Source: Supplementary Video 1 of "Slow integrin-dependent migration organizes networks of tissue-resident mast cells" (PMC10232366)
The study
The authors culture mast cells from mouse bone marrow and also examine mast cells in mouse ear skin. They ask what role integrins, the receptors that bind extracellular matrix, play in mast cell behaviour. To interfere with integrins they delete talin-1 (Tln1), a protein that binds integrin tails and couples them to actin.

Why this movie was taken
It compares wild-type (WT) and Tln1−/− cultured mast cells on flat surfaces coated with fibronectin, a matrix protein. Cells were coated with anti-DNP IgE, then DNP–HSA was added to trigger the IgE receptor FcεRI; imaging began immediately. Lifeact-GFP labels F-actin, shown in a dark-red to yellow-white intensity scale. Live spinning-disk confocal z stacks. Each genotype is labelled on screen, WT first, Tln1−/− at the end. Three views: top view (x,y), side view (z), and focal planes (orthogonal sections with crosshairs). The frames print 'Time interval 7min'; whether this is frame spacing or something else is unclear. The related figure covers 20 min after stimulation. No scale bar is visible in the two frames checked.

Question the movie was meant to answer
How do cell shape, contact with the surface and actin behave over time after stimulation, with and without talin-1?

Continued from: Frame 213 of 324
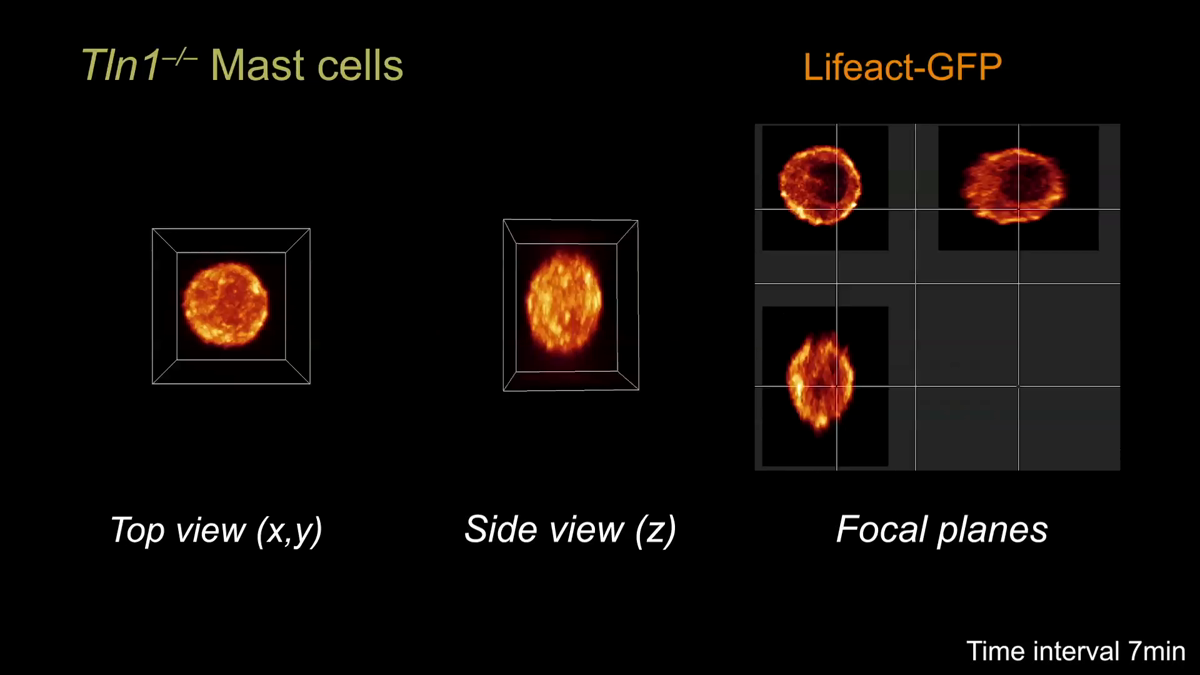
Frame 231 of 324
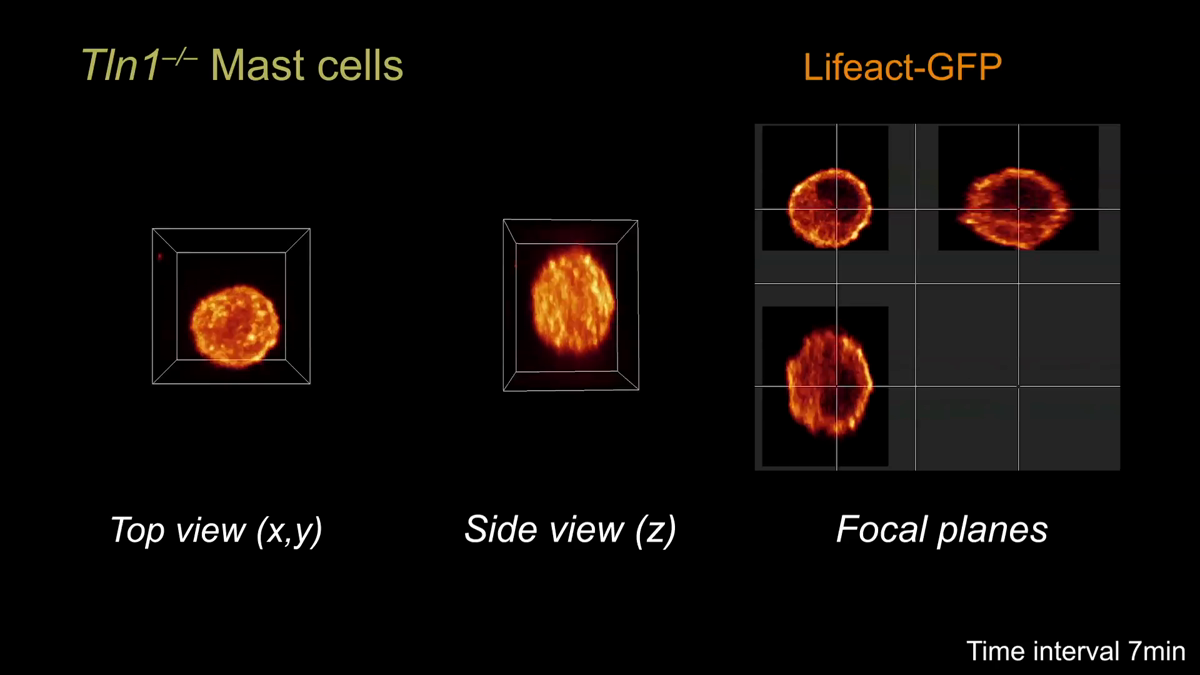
The Tln1−/− cell stays round while sliding sideways by about 30% of its own diameter, without extending any lamella. It therefore appears to be moved rather than crawling, which fits an integrin grip too weak to anchor it on fibronectin, although stage drift could look the same. The probable nucleus swings only modestly within the cell, arguing against obvious rolling. The side view shows no foot and no loss of height.

The absence of spreading is not yet telling. This stretch contains only eight distinct images, each held for two or three movie frames, and the WT cell was still a rounded oval in its eighth image. If instead both clips span the same real time, as their equal length suggests, the WT cell would already have been a broad-based dome.

The cortex is not inert. F-actin brightens sharply at one point on the rim, persists briefly and fades, while other patches come and go. Actin probably still turns over, but these local accumulations do not become a spreading edge, and Lifeact does not show whether FcεRI signalling drives them. The vertical section widens mainly because the drifting cell moves through a fixed plane.

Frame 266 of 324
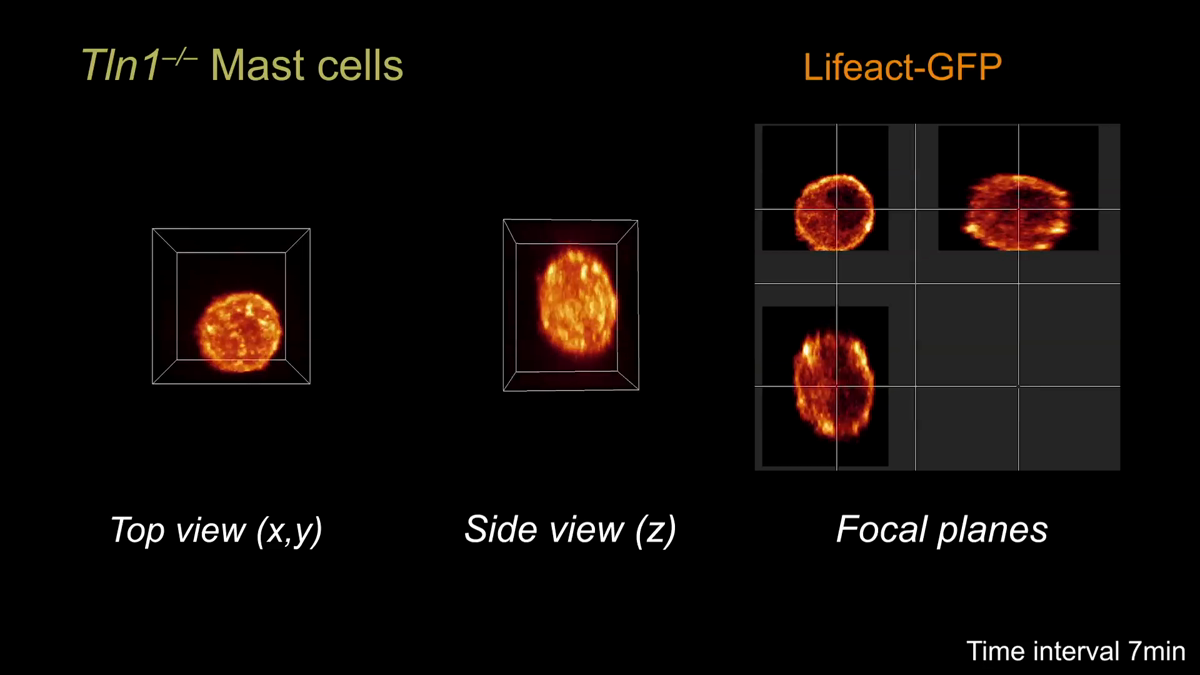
The Tln1−/− cell still fails to spread. It keeps nearly the same diameter and height, and no F-actin foot or lamella forms. The WT cell had flattened and begun ruffling by the same fraction of its clip; even matched image for image, it was by then a dome with a widening actin foot. Either way the two cells now differ. The knockout cell drifts by about a fifth of its diameter, reverses, and ends within a tenth of where it began. This wander fits weak anchorage better than directed crawling, although stage drift remains possible. The flat edge in the latest sections is the cell meeting the image boundary, not a matrix contact.

The probable nucleus swings one way around the cell and then back past its starting position. The loosely held cell may be rocking rather than rolling steadily, though the nucleus could also move internally.

The cortex remains continuous and active. It briefly becomes slightly angular and notched, then rounds up, while its fine speckle gathers into fewer, larger F-actin patches. Probably actin assembly and contraction continue, but without talin-1 their forces are poorly transmitted to fibronectin.

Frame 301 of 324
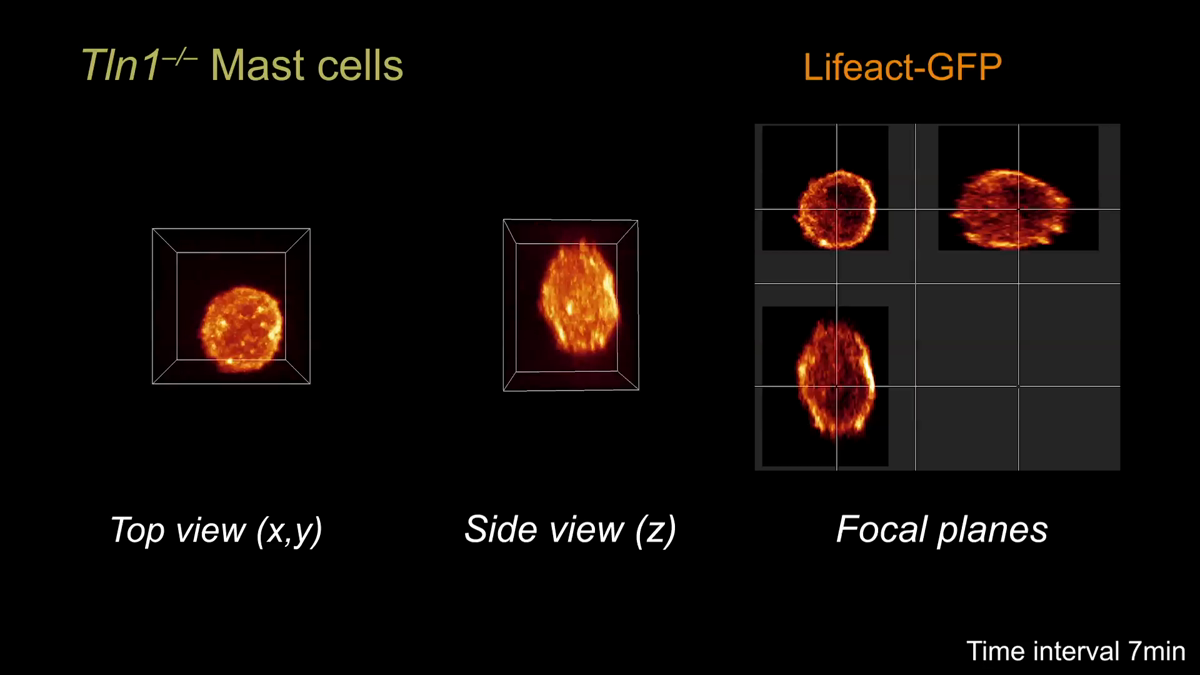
The Tln1−/− cell remains round and tall, so a simple delay in spreading looks less likely. Matched image for image, the WT cell had already spread almost fully by this stage; if the two clips cover equal time, it had also gone through several ruffling cycles. Here neither pole broadens into an F-actin foot, and the vertical section even tapers a little at its ends. The cell shifts by about a fifth of its diameter and then returns, which fits jostling on a weak attachment, or stage movement, better than directed crawling. The probable nucleus swings back and forth but stays largely on one side, so the cell rocks without sustained rolling.

The cortex keeps remodelling. Small points and blebs or microvillus-like bumps appear on the rim, giving it a briefly angular outline, but none widens into a lamella. By the end, F-actin is concentrated along one flank for much of the cell's height. Probably cortical actin assembles or contracts locally there, but without talin-1 it lacks the integrin link needed to pull the cell flat. Talin-null fibroblasts likewise stay small, round and very weakly adherent on fibronectin (PMC4749545). One cell cannot establish how general this is in mast cells.

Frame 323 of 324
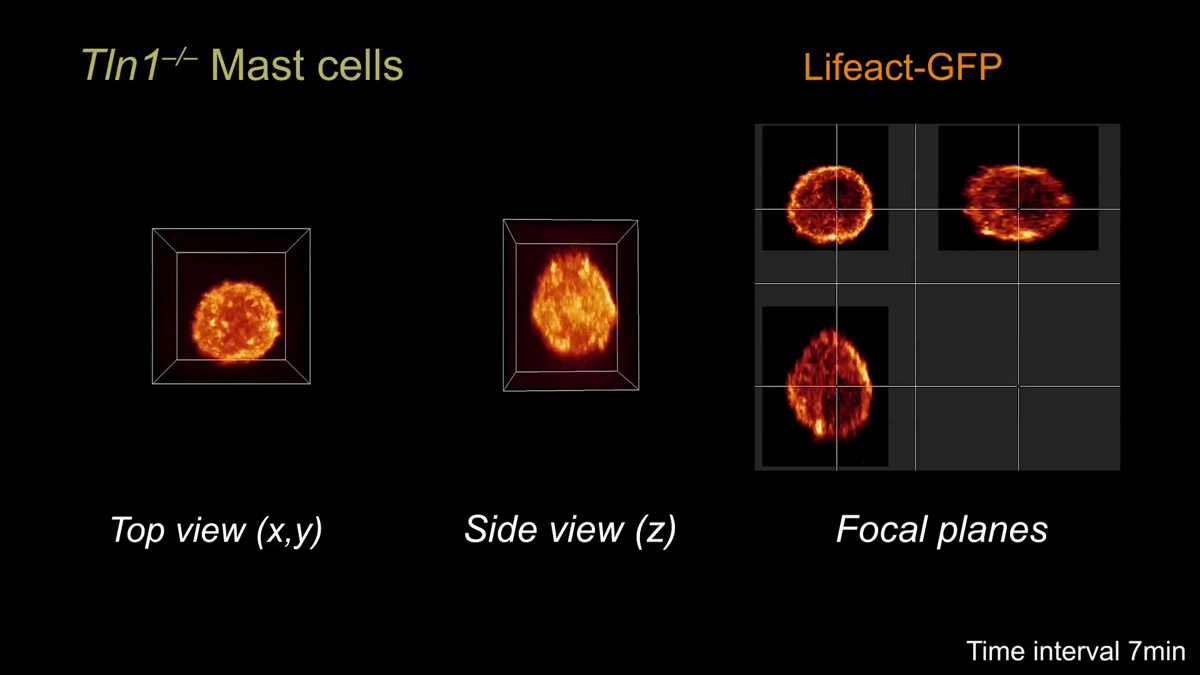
The Tln1−/− cell ends the sequence without spreading, still a tall, rounded body with no lamella, F-actin foot or retraction spikes. It widens by about 7% along one horizontal axis but hardly along the other, while its height falls by about 6%. That height change lies within the fluctuations seen earlier in this cell, so it is better read as a slight change of shape or settling than as the adhesion-backed flattening of the WT cell. The small sideways shift still fits loose attachment, and the probable nucleus stays off-centre.

The cortex keeps turning over. The F-actin concentration along one flank breaks into shorter stretches that fade and partly return, while patches brighten briefly near either pole and small points come and go on the rim. Probably the cell still assembles and contracts cortical actin, but without talin-1 cannot couple it to integrins gripping fibronectin. Lifeact does not show whether FcεRI signalling is intact, so weaker activation of this particular cell remains possible.

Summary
Mast cells remodel cortical actin when antigen cross-links IgE on FcεRI. From other work, talin-1 activates integrins and couples them to F-actin, allowing a cell to grip fibronectin. The clock is ambiguous, so times here are movie frames. Both clips run for 112 movie frames, but WT supplies 112 different images and Tln1−/− only 45, so equal frames need not mean equal time; the printed 7 min may be the length of each clip. The WT cell was round and ridged at frame 51, then spread into a low dome with a thin actin-rich lamella by frame 81, its basal section growing about elevenfold and nearly all dorsal folds disappearing. From about frame 87 its edges cycled through lamella, upright ruffle and withdrawal. The contact lost about a quarter of its area by frame 107, then regained it. Withdrawing edges left probable retraction fibres. At frame 149 the cell was still flat, with F-actin dense around a dim contact centre. By frame 162 some ruffles had turned back into lamellae; frames 163–212 hold that last image. The Tln1−/− cell, seen from frame 213 to 323, stayed round and tall. Its cortical F-actin patches changed and the cell wandered by up to about a third of its diameter, but no lamella formed.

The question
Partly answered: the contrast is clear for these two cells, but one per genotype cannot show how general it is. WT flattened, widened its contact and kept reorganizing peripheral actin (frames 51, 81, 149). The Tln1−/− cell kept its rounded shape and cortical actin shell without an actin-rich foot (frames 231, 323). This holds even if images are matched one to one, since WT had spread by its 31st image and Tln1−/− had not by its 45th. It supports a need for talin-1 in adhesion-backed spreading, but not in building or remodelling cortical actin. Other movies of the study agree: without IgE stimulation, Tln1−/− cells also stay rounded on a fibroblast-made fibronectin matrix, yet when confined under agarose they do form flat, lobed actin edges. Protrusion itself may therefore survive, with anchorage lost. The Tln1−/− horizontal section cuts near mid-height, so its contact is judged only from side views and vertical sections. Without unstimulated cells or a signalling readout, FcεRI's contribution and equal activation remain untested.

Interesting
First, WT protrusion moves around the perimeter: one lobe collapses while the opposite skirt advances (frames 137–149). Sites may compete for actin, its activators or membrane tension. But the skirt starts while the lobe is still near full reach, and both extended slightly together around frames 121–125, so I am confident only that the active site moves, not that sides strictly alternate. Rac or Arp2/3 reporters, tension probes and local photoactivation of Rac could test competition.

Second, dorsal folds disappear as the footprint grows (frames 51–83), so they may be a membrane reservoir for spreading. Alternatively they are stimulated ruffles: antigen-activated RBL mast cells form dorsal ruffles first and large lamellipodia next (PMC9954420). Confidence is moderate at best, because Lifeact shows actin rather than membrane. A membrane dye with surface-area measurements, or locking folds by manipulating ezrin, could test it.

Third, F-actin patches on the Tln1−/− cortex brighten, merge and fade, and late on gather along one flank (frames 213–323). Actin turnover or contraction may continue without integrin coupling. I am confident the patches change, but less sure why, since rocking of the cell could move them. Actin photobleaching recovery, myosin imaging and comparison with and without antigen would help, with calcium or degranulation measured alongside.

